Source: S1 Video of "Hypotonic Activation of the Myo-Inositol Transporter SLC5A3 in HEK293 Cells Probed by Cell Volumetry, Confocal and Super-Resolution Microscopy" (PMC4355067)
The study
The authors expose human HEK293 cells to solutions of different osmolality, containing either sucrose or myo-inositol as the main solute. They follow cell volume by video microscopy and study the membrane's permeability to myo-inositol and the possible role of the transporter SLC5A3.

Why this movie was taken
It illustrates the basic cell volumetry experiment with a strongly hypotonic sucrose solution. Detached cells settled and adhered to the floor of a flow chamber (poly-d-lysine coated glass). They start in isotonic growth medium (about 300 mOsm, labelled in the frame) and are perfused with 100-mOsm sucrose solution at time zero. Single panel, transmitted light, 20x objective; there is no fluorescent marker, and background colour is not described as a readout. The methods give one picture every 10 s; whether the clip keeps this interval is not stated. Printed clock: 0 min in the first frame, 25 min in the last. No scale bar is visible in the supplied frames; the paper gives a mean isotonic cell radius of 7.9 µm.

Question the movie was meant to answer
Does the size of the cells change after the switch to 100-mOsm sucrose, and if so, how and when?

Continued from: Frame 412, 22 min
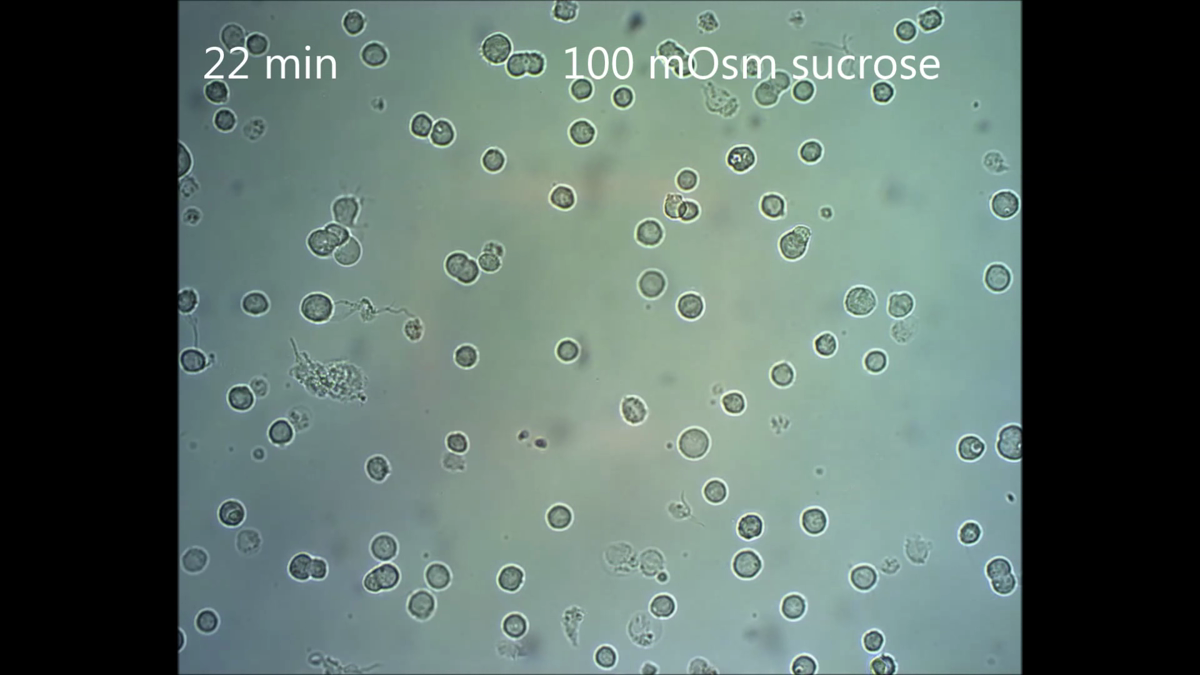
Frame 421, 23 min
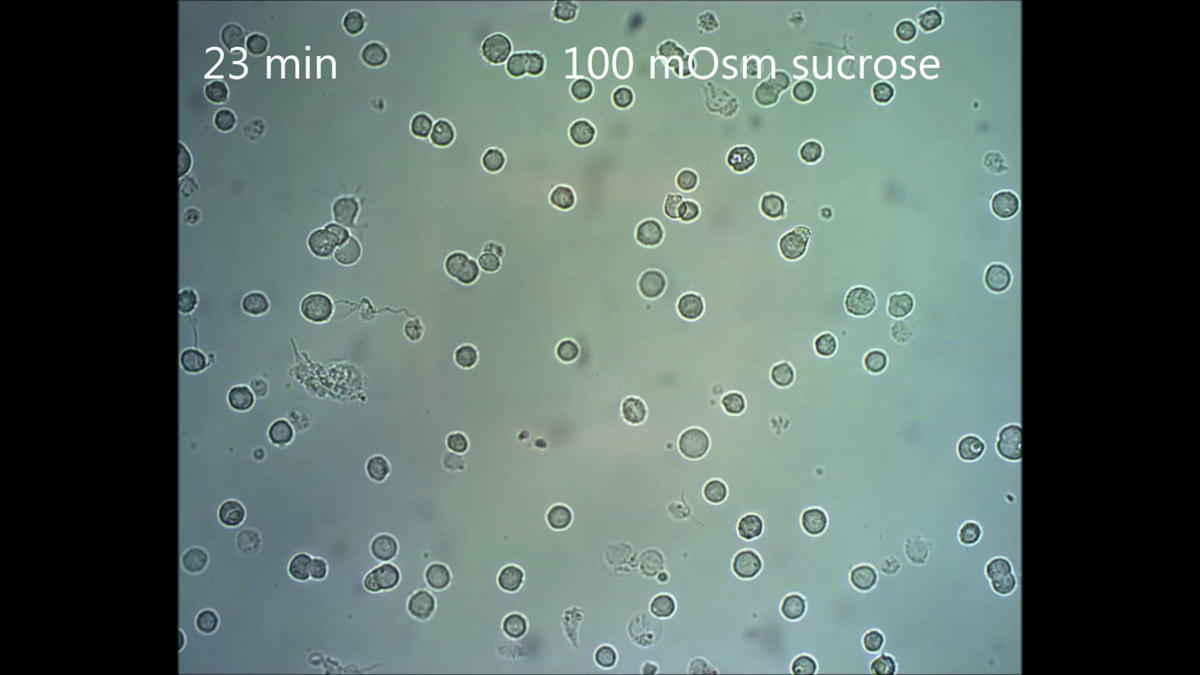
The intact HEK293 cells hold their volume over this short interval. Large smooth cells and small angular ones keep their diameters, and none starts to swell again in 100-mOsm sucrose. Net water flow is therefore too small to resolve, which fits cells whose remaining solute is close to balance with the dilute solution. Slow solute loss could continue unseen, so this adds no new evidence for regulatory volume decrease.

Surface remodelling is also nearly quiet: existing points persist, and at most one small cell becomes slightly more angular, perhaps from a minor cortical contraction. The two-lobed oval beside the small grainy pair keeps its waist without deepening it further. That leaves division and two adhering cells equally open, because a furrow could stall or advance too little to see in this time.

The pale sac stays smooth and round and its neighbour stays crescent-shaped, consistent with a still-sealed envelope that is neither filling nor emptying.

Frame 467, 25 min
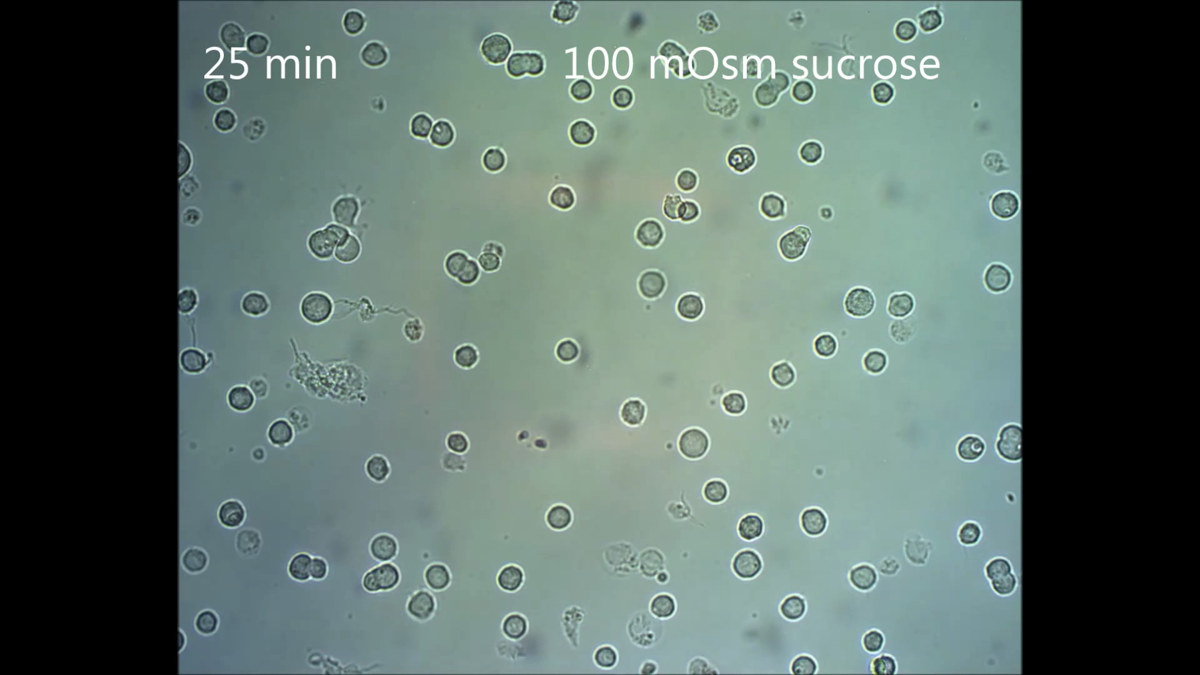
The intact HEK293 cells end the experiment almost back at their isotonic volume: the median radius changes by only about 0.3% from 23 to 25 min and rests about 2% above isotonic, near 1.07 times the starting volume, with no general reswelling in 100-mOsm sucrose. Cortical remodelling continues at nearly constant size, as the knobbly pair near the top smooths its edges and the oval cell near the centre rounds up.

The two-lobed oval beside the small grainy pair gradually deepens its cleft again, so its standstill at 23 min was only a pause. Slow cytokinesis fits, but so do two adhering cells rounding apart, since no separated chromosomes are visible. The pale sac keeps its smooth, closed outline.

Over the whole movie, the cells swell to about 1.8 times their volume within about 2 min of sucrose arrival, then lose nearly all of that gain over the next 20 min or so. Because sucrose can barely enter, this fits regulatory volume decrease, probably through loss of KCl and small organic osmolytes, possibly including myo-inositol. The movie shows size only, so it cannot identify the pathway or test SLC5A3.

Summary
HEK293 cells hold impermeant macromolecules and ions behind a water-permeable membrane, so dilution draws water in until they shed solute. During the first minute they sit at a steady isotonic volume, many with knobbly surfaces. Once 100-mOsm sucrose arrives, nearly all swell together: within seconds to tens of seconds they are measurably wider, and about 2 min later (clock about 3 min) the median radius peaks 22% above isotonic, roughly 1.8 times the volume, with paler interiors. They stop short of the roughly 30–40% radius gain expected of a near-ideal osmometer, so early solute loss, slow chamber exchange or both limit the peak. Volume then falls in unchanged solution, to about 1.57 times by 8 min, 1.37 by 11 min, 1.20 by 15 min and 1.07 by 25 min. Since sucrose is nearly impermeant, this fits regulatory volume decrease: solute leaves and water follows. KCl and small organic osmolytes, through swelling-activated pathways, are likely but not shown. A few fragile bodies, and one cell that looked intact at first, fail while their neighbours recover.

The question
Yes, cell size changes in two phases: fast swelling that peaks near 3 min on the clock, then slow recovery to within about 2% of isotonic radius by 25 min. About 60 cells measured one by one agree, and distances between cells stay constant, so magnification did not change. Half of the volume gained is lost by about 11–12 min in the typical cell, but individual cells range from about 8 to 18 min. Neighbouring views seconds apart hide the slow phase; it is clear over minutes. Chamber exchange blurs the true swelling rate. The change in medium could slightly alter edge contrast, but recovery is measured within one solution. The movie cannot identify the solutes lost or test SLC5A3.

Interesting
1. A few cells acquire bright, round inclusions during recovery. They are clearest in one upper-central cell, where small ones appear by about 5–6 min and are prominent from 11 min. They may be vacuoles formed as excess membrane is internalised or water is sequestered. Vacuoles reported in hypotonic HEK cultures take hours (PMC11599563), so these may differ. Fairly sure they appear; unsure of origin. Test with a membrane dye and extracellular dextran.

2. Knobbly cells smooth during swelling, outlines are roughest around 11–15 min, in mid-recovery, and smooth again by 20–25 min while volume is still falling or low. Roughness therefore does not simply track volume. Membrane reserve may unfold and refold, then be reorganised or retrieved by the cortex. Fairly sure of the sequence, not the mechanism. Test with cortical actin and membrane reporters, plus myosin or endocytosis inhibitors.

3. A small two-lobed pair merges into one round cell during swelling and stays single after recovery. Its final size accounts for both lobes together, so a late division furrow probably reopened rather than one cell hiding behind the other. Fairly sure of the merger; unsure the lobes were sisters. Test with a membrane reporter and a midbody marker.

4. A pale sac in one cluster looks collapsed around 8 min, but is round, greyer and smooth by 25 min. A damaged envelope may have resealed and refilled, though rolling or focus could contribute. Low confidence. Test with propidium iodide and calcein retention.

